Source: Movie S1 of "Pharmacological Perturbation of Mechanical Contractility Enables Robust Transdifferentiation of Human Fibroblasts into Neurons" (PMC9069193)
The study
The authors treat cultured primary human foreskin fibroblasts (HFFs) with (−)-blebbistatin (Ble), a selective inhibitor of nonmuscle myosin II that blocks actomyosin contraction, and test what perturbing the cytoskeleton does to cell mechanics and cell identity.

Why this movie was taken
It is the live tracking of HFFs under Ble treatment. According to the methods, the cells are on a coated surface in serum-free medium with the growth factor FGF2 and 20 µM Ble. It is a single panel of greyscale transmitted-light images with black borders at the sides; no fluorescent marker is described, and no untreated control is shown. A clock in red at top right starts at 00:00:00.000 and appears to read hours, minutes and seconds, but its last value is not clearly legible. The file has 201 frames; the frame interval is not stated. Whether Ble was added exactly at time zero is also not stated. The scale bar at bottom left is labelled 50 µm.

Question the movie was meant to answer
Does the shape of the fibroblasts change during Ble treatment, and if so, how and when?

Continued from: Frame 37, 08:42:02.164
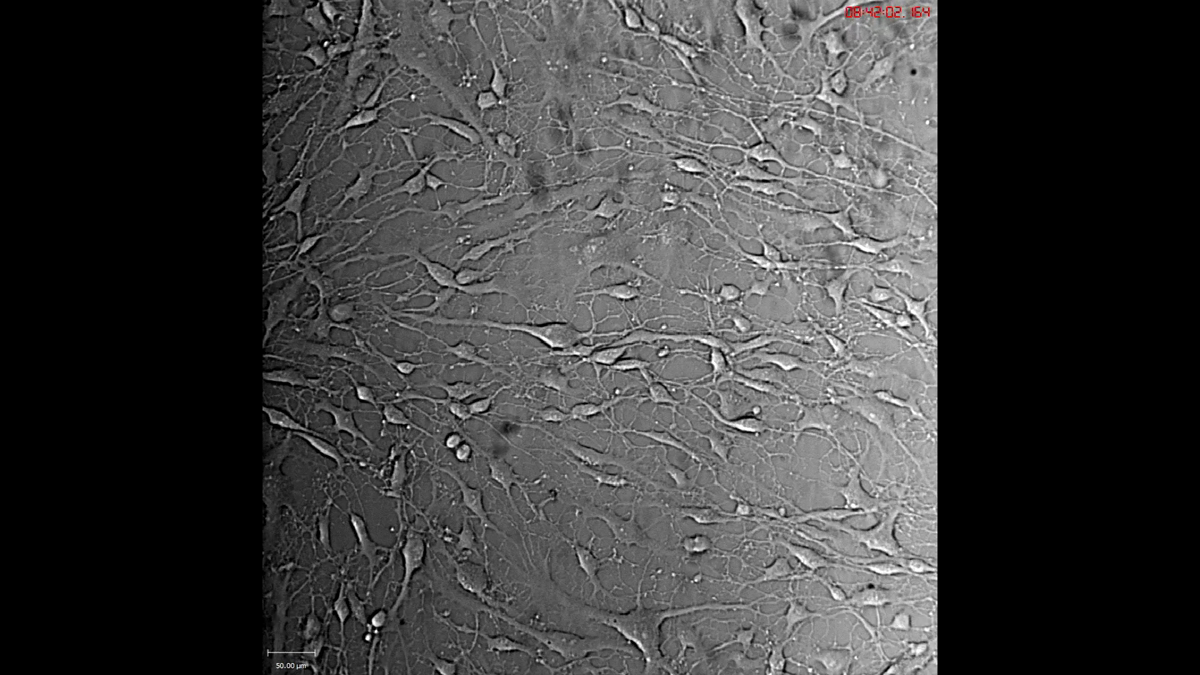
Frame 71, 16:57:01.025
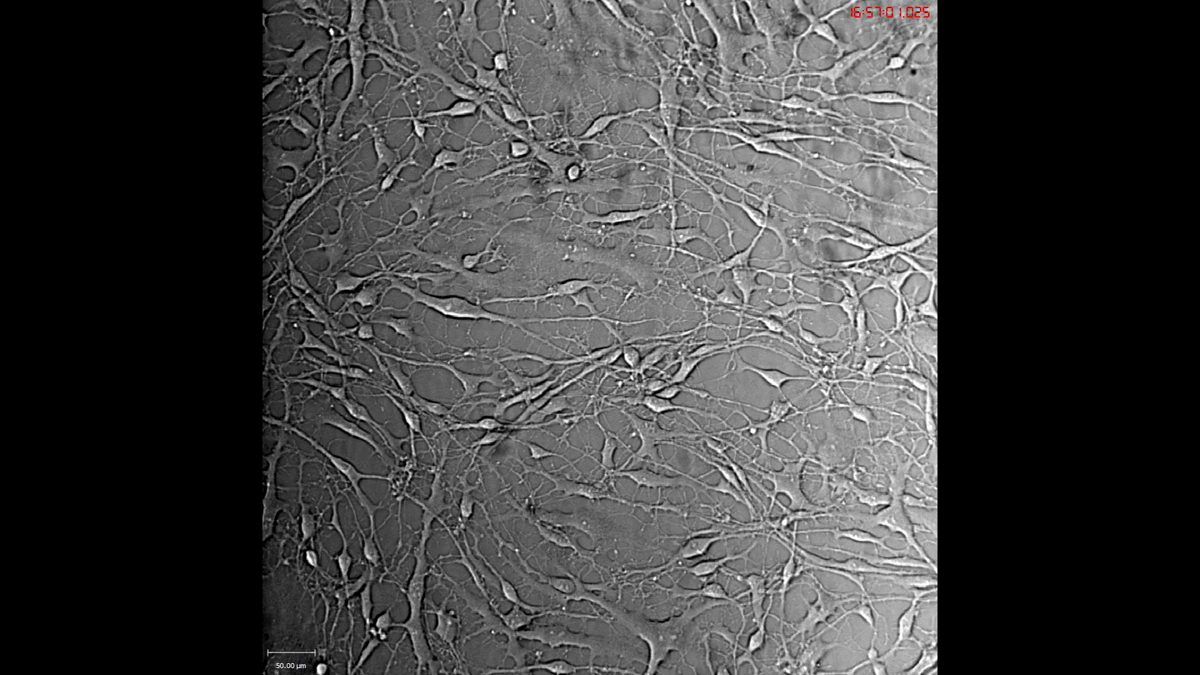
The fibroblasts have consolidated their branched network into thicker, longer cables that meet at shared nodes. In the centre, several cells now lie side by side in a diagonal bundle where separate spindles and fine mesh lay at 08:42, and processes at lower left radiate from a granular cluster. The gaps are wider and more clearly outlined, so the loosened order is being partly replaced by local bundles. Neighbouring processes probably zip together by cell-cell adhesion, as neurites do in culture, while residual myosin II or elastic tension straightens them. The granular nodes could be dead-cell remnants that anchor processes, or beaded process tips.

Cytokinesis kept failing early in this interval. The two-lobed cell in the lower-right stream was one body again by about 09:24, and the two halves left of centre flattened and, by about 10:54, appeared to join into one broad cell. Two refractile round cells at upper left have stayed round since about 10:54 without visibly splitting, far longer than a normal mitosis; stalled mitosis or dying cells are both possible. Over the last 45 minutes the layout barely changes, so this is slow remodelling.

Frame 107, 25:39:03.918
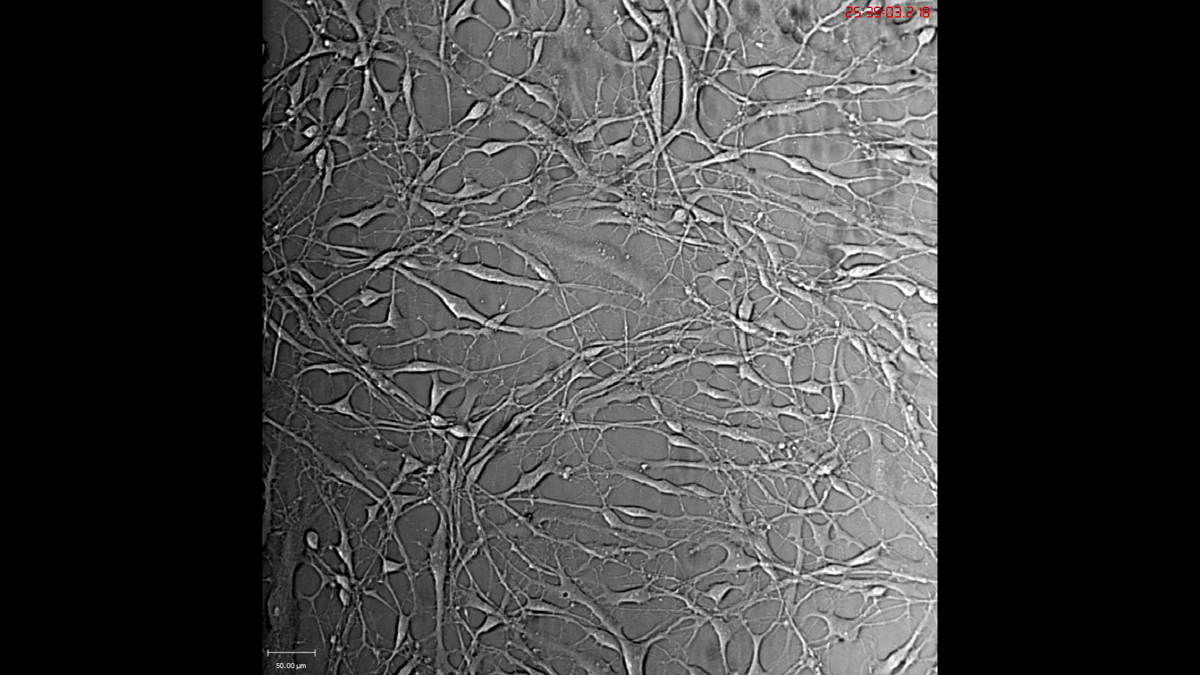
The fibroblasts keep coarsening their network: over nearly nine hours the processes have gathered into longer shared cables, while most cells keep a narrow body with two or more processes. The diagonal bundle through the centre now converges with others on a hub at lower left, where several parallel processes fan downward in place of mostly one broad strand. The fine mesh has thinned in several gaps. Neighbouring processes probably keep zipping together by adhesion, while weak branches are lost or absorbed.

A broad, flat cell with a pale granular centre persists near the middle of the field, so the response remains uneven. Over the last 45 minutes the cables hold, while a branched cell at left lengthens and a small neighbour shortens. Neither persistent round cell at upper left was seen to divide: one dimmed and was lost against a flat cell by about 20 hours, and the other flattened into a lens shape by about 21 hours. That argues against a normal, completed mitosis in either. The form's durability suggests continued myosin inhibition, perhaps reinforced by altered gene expression or serum-free FGF2 medium, but neither is shown.

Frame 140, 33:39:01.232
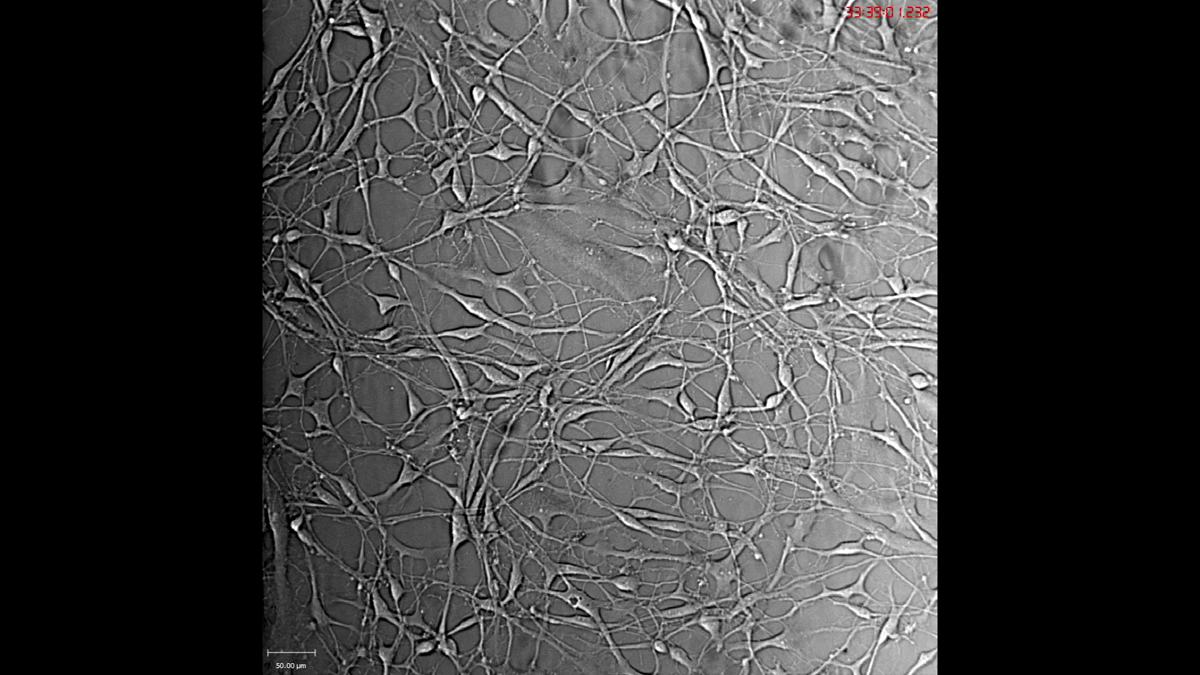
The fibroblasts keep rewiring their network rather than simply thickening it, so my reading of steady coarsening was too simple. Over eight hours the long arched cable through the centre has given way to shorter bundles that fan from two neighbouring hubs at lower left. In the right-hand stream, mostly parallel strands are now crossed by diagonal and perpendicular cells, with oval bodies where processes meet. Bundling is therefore reversible: strands probably detach and respread through actin-driven protrusion, while neighbour adhesion captures them into new nodes. Residual tension could pull spans straight.

The broad, flat cell sheet near the centre persists, so cells still differ in how they respond, perhaps because of stronger adhesion or different internal support.

In the last 45 minutes the layout holds, but a spindle at the right edge draws up into a refractile oval. That fits early mitotic rounding, though detachment or injury is also possible. The network's lasting branched form still says nothing about cell identity.

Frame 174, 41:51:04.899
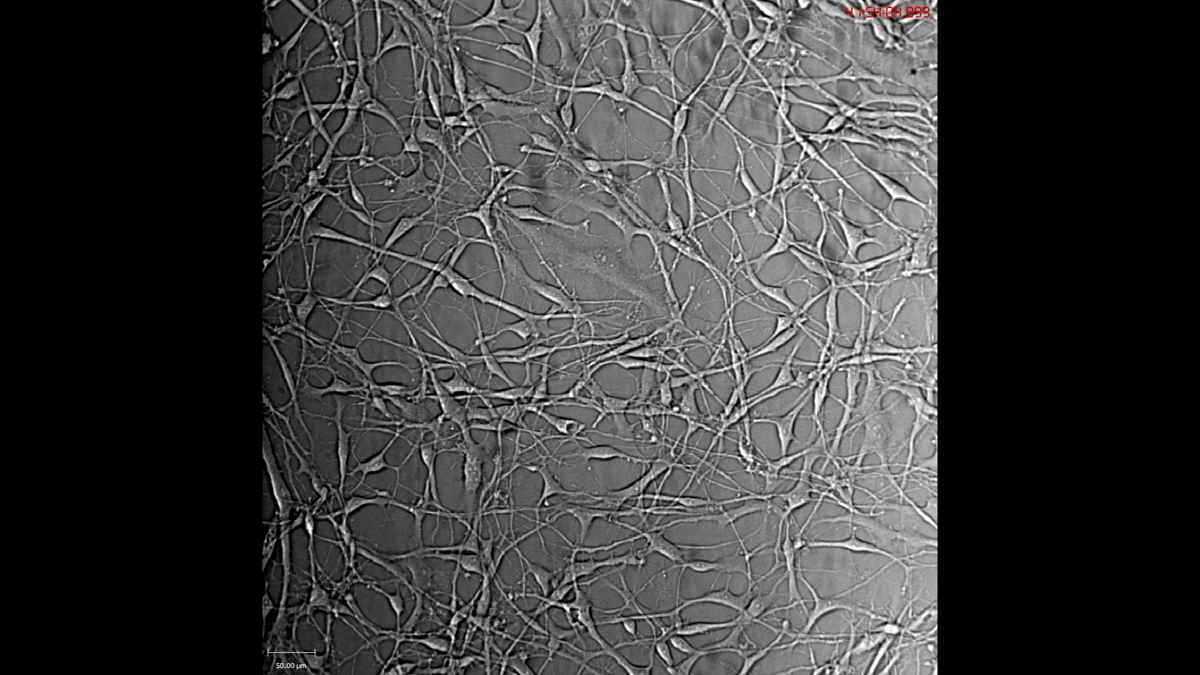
The fibroblasts keep dismantling and rebuilding their network, so its branched form is maintained by turnover and not by fixed cables. Over about eight hours (the frame clock reads 41:54), the two lower-left hubs and their parallel fan have largely disappeared. A looser lattice of crosswise and lengthwise strands, with angular or spindle-shaped bodies where they meet, now occupies that region. Cells have probably moved along or between strands as protrusions found new partners and old contacts let go, with weak myosin II leaving many branches unretracted.

In the last 45 minutes the lattice holds while single cells remodel. In the former hub region, a sharply outlined, lens-shaped body broadens and flattens, as in actin-driven respreading, and a nearby spindle becomes a smaller branched body. The broad, flat cell near the centre persists, so some spread area survives. The rounded cell at the right edge turned angular by about 34:24 and flattened within the next hour or so without splitting, so its rounding was probably a passing shape change and not a completed mitosis.

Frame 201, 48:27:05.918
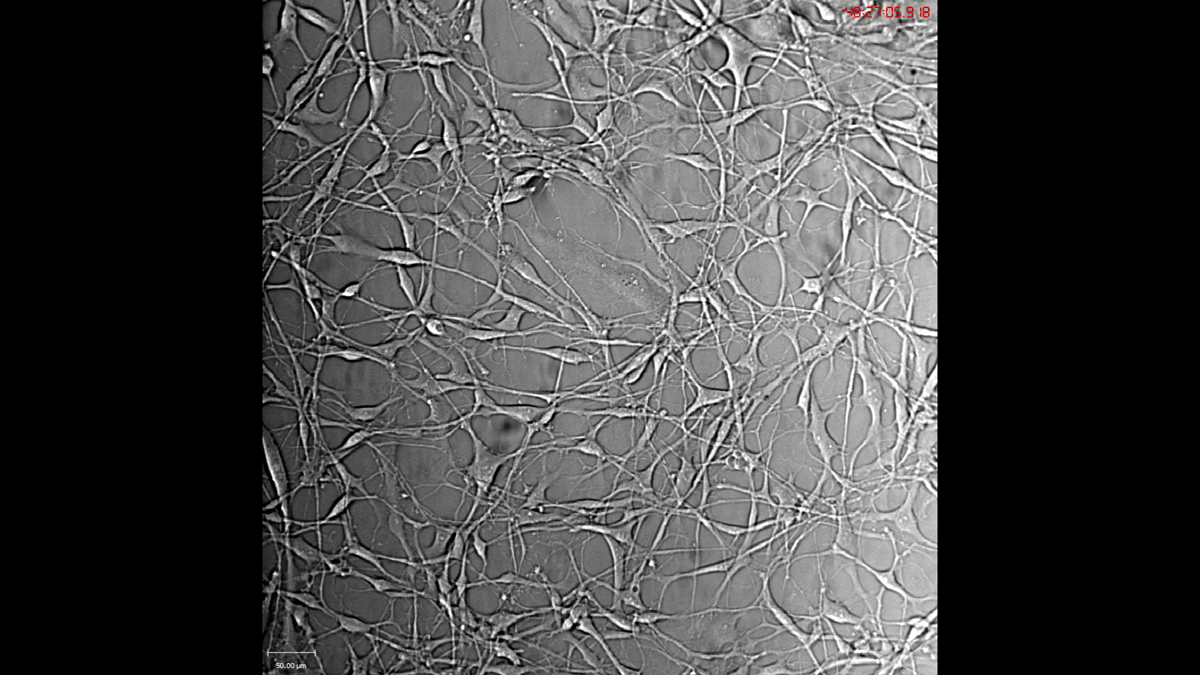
The fibroblasts finish the movie still branched and interconnected, and still rearranging. Over about six and a half hours, many crosswise strands at lower left have given way to a more open, diagonal mesh, while several cells and processes now converge on a node at the lower tip of the broad, flat sheet. Near the top right, a large star-shaped cell holds several thick arms. At left, a spindle carries a broad, fan-like lamella, so actin-driven spreading probably remains possible with myosin II presumably weak.

In the last 45 minutes the network holds, while a teardrop-shaped cell below that spindle draws up into a refractile ball, perhaps entering mitosis or detaching.

Overall, the fibroblasts lost spread area within the first hour, became branched over hours and kept that form through continual turnover to 48 hours. This fits sustained loss of contraction, but without an untreated control or washout the movie cannot prove the cause or show a new identity.

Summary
Spread fibroblasts normally balance myosin II contraction against adhesion. At clock zero they form flat, aligned streams. By 12 minutes some bodies thicken, by 27–42 minutes many are compact with thin processes, and by about 01:39 most are. Weakened stress fibres probably let the flanks recoil while the tips stay anchored. Bodies mostly hold their places through 02:54, so this phase is reshaping more than migration. A fine mesh shows clearly from 03:08, but illumination and focus changed then. From 02:24 several cells round up and cleave, yet most of these pairs rejoin into one cell by about 06:17.

By 08:42 multipolar cells are joining into a network, probably through actin-driven protrusion, microtubule support and poor retraction. Shared cables and hubs are prominent at 16:57–25:39, but are rearranged by 33:39–41:54. The kymograph agrees: in the strip it samples, strands wander, merge and split until the end. At 48:27 the cells are still branched and remodelling, so this form persists through turnover. Actin, adhesions and tension were not labelled.

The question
Yes, fibroblast shape changes strongly. Flat, aligned cells at 00:00 begin thickening by 12 minutes; compact bodies with thin processes are common by 27–42 minutes and predominate by about 01:39. That form largely holds at 02:54; multipolar, connected cells are evident by 08:42 and remain so, with rearrangement, at 25:39 and 48:27. A few cells stay broad. The movie therefore answers whether and when clearly, relative to its own clock. It answers how only partly: it shows lost spread area, branching and rewiring, but not the molecular cause. Failed cleavage is an independent sign that fits weak myosin II. Without an untreated control, washout or known addition time, attributing the change to blebbistatin is inference, and shape alone cannot show identity.

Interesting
First, cells start cytokinesis but most fail to finish it. At least eight that furrowed between 02:24 and 08:42 return to a single outline within about three hours; the upper-centre pair, 23 µm apart at 04:21, is one cell by 05:33. One pair right of centre stays apart. Partial myosin inhibition could let furrows ingress and then regress; 12.5 µM blebbistatin leaves some human fibroblasts binucleate (PMC554097). I am confident of the rejoining, not of nuclear number. Label chromosomes and membrane, count binucleate cells, and compare doses with an untreated control.

Second, a broad, flat cell with a granular centre persists near the middle of the field while neighbours branch (25:39–48:27), and is probably the flat cell already there at 01:39. It could be senescent, multinucleate or strongly adherent. Its persistence is fairly clear; its nature is a guess. Stain nuclei, senescence-associated β-galactosidase and paxillin.

Third, bodies slide roughly 10 µm along strands (03:08–03:51), and hubs later dissolve. Dynein-driven nuclear movement and reversible cell-cell adhesion could explain these respectively. I am confident of the movement, not the mechanism. Track labelled nuclei and microtubules with dynein inhibited, and block N-cadherin separately.

